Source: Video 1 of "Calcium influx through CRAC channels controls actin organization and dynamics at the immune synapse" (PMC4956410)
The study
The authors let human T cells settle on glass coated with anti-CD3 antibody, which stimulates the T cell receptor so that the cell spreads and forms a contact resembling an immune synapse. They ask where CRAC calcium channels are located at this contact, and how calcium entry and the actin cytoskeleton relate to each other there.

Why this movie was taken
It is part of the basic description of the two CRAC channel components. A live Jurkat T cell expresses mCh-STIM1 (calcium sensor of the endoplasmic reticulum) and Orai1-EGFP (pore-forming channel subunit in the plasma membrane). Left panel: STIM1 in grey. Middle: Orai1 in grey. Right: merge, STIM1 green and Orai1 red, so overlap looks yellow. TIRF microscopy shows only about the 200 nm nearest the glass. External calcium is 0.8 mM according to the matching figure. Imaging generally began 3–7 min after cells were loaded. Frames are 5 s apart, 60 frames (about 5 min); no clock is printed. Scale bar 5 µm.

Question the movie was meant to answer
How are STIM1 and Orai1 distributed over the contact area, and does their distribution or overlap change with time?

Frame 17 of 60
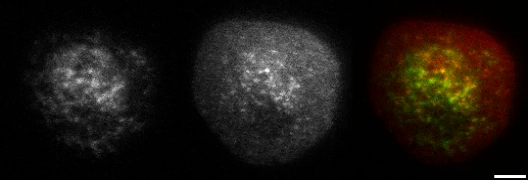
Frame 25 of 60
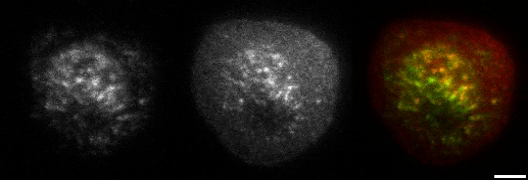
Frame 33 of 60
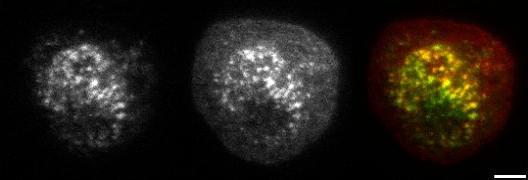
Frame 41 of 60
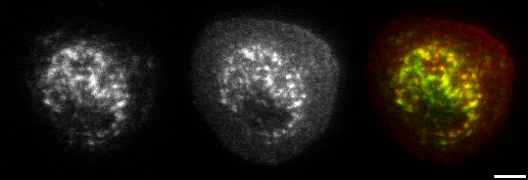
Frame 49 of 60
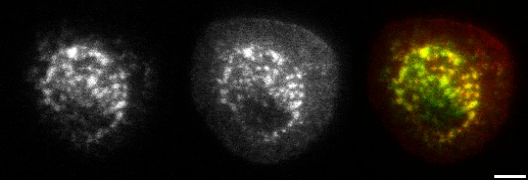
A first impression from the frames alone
STIM1 and Orai1 travel inward as coupled puncta and stop at a fixed border. Seen: puncta carrying both proteins appear outside the inner contact, creep inward at roughly 1 µm per minute (earlier notes) and collect at its border, while the border and cell edge stay nearly in place. The movers include an ER protein and a plasma membrane protein, so this looks like transport of whole ER–plasma membrane junctions, not of Orai1 alone. Known: retrograde actin flow carries receptor clusters inward in Jurkat cells. Inference: flow drags junctions until it weakens or meets an anchor. Sequential assembly of new junctions nearer the centre could mimic slow travel. If channels open before arrival, calcium entry would begin on moving sites and be focused by transport.

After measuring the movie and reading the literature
Calcium channel junctions drift inward and stop
In one T cell on stimulating glass, some small spots carrying both the calcium channel and its ER partner slide slowly inward together and nearly stop at the edge of the central zone; the movie's own paper already reports and plots this inward travel.

When a T cell spreads on stimulating glass, calcium enters through Orai1 channels switched on where the ER, carrying STIM1, touches the plasma membrane. The first reader saw double-labelled spots creep inward and stop at a border. It is real, and the paper reports it from this very movie.

The tests that would prove the cause, photoconversion and stopping actin with both proteins labelled, cannot be run here; actin is not visible in this movie. What can be tested is whether the two proteins move together. Tracked separately in this one cell, 49 matched pairs moved at the same mean velocity (-9.4 and -9.0 nm/s, r = 0.82). 38 of 49 went inward in both channels and 6 of 49 outward; 15 of 49 were clear movers at about 21 nm/s, near the reader's 1 µm per minute, and none went outward that fast. Shuffling frames removed almost all pairs. Spots inside the border stand still.

Three limits follow. First, few spots were followed across the border: 3 of 4 Orai1 and 4 of 4 STIM1 tracks slowed, and the outer speed looks roughly flat before the drop, so an abrupt stop fits better than smooth slowing. Second, the border is only roughly fixed; on the left it filled outward by 2-3 µm. Third, arrival is the smaller part of the build-up: over nine settings, spots appearing in place outnumbered arrivals, from 29 against 12 to 28 against 19. The Orai1 channel alone showed no flow in the outer ring.

The best explanation is that inward-flowing actin pushes junctions until the flow ends. In Videos 3 and 9, one cell each, ER and actin move at similar speed at the same radius, and in Video 9 both wait for calcium to return. Further out their measured speeds disagree, and Video 2 shows little average flow. Stepwise assembly and retraction along microtubules remain possible; the paper shows ER tubules growing on microtubule tips.

The source states that puncta with both proteins move to the centre in 27 of 68 cells, calls them ER-plasma membrane junctions, and credits actin. Figure 1B follows one such spot and Figure 1C draws the trajectories. Earlier work already showed actin carrying receptor clusters inward in Jurkat cells.

What remains is one caution: the paper's 47 nm/s is a frame-to-frame speed, and in my tracks even still spots give 31-36 nm/s that way. The directed speed may be lower. That is not a new finding.

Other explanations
1. Sequential assembly of new junctions nearer the centre. Against: single spots are followed in both channels, e.g. frames 15-28 at -23 and -22 nm/s and frames 19-25 at -25 and -24, and by eye frames 23-33. For: in-place appearance is common. Needs photoconversion; cannot be run. About 9% as the main cause of motion.
2. Retraction of ER tubules along microtubules, taking Orai1 along. For: ER tubules grow on microtubule tips (Figure 2 supplement 1), and some retract along the same path in 10 of 20 cells. Against: in Video 9 ER and actin start together on calcium return. Microtubules are not labelled here. About 9%.
3. Drift, shrinkage, focus or tracking bias. Against: inner spots are still, the edge is almost still, shuffling removes pairs and reversal flips the outer STIM1 sign. About 2%.
4. Fixed anchor at the border instead of loss of flow: not separable in this movie. The abrupt stop is compatible with it; the inward-moving edge of the actin-free zone in Videos 3 and 9 (6.0 to 3.8 µm and 5.7 to 4.5 µm) speaks against a fixed one in those cells.

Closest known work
PMC4956410 (source, relevant passages and six figures opened plus one supplement): same cell, same puncta, same explanation. Differs only in speed measure: 47 nm/s frame to frame over 24 puncta; mine about 21-24 nm/s net for 15 movers in one cell.
PMC2912367 (opened at matching passages): actin flow carries receptor clusters inward in Jurkat cells, and actin slows toward the centre; same transport principle, no STIM1 or Orai1 match found.
PMC8583858 (opened at matching passages): Orai1 accumulation at bead synapses over 1-60 min, citing the source for ER redistribution; no tracking of moving puncta in the passages read.
PMC12936205 (searched inside for Hartzell, Orai1, STIM1 and CRAC, no match; otherwise abstract only): receptor microclusters, mostly inward with some outward.
PMC6658532 (abstract only): septins and ER-PM junctions, not synapse transport.
Left as new: nothing about the transport; only a caution on the speed measure.

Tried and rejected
First run of the robustness test printed nothing; rerun in faster form. Gradual slowing toward the border: not supported by tracks. Orai1 pattern shift in the outer ring: no flow seen, blurred by diffuse signal. Video 2 as a repeat: rejected, weak flow. STIM1-Orai1 offset of 0.8 px: treated as panel registration.

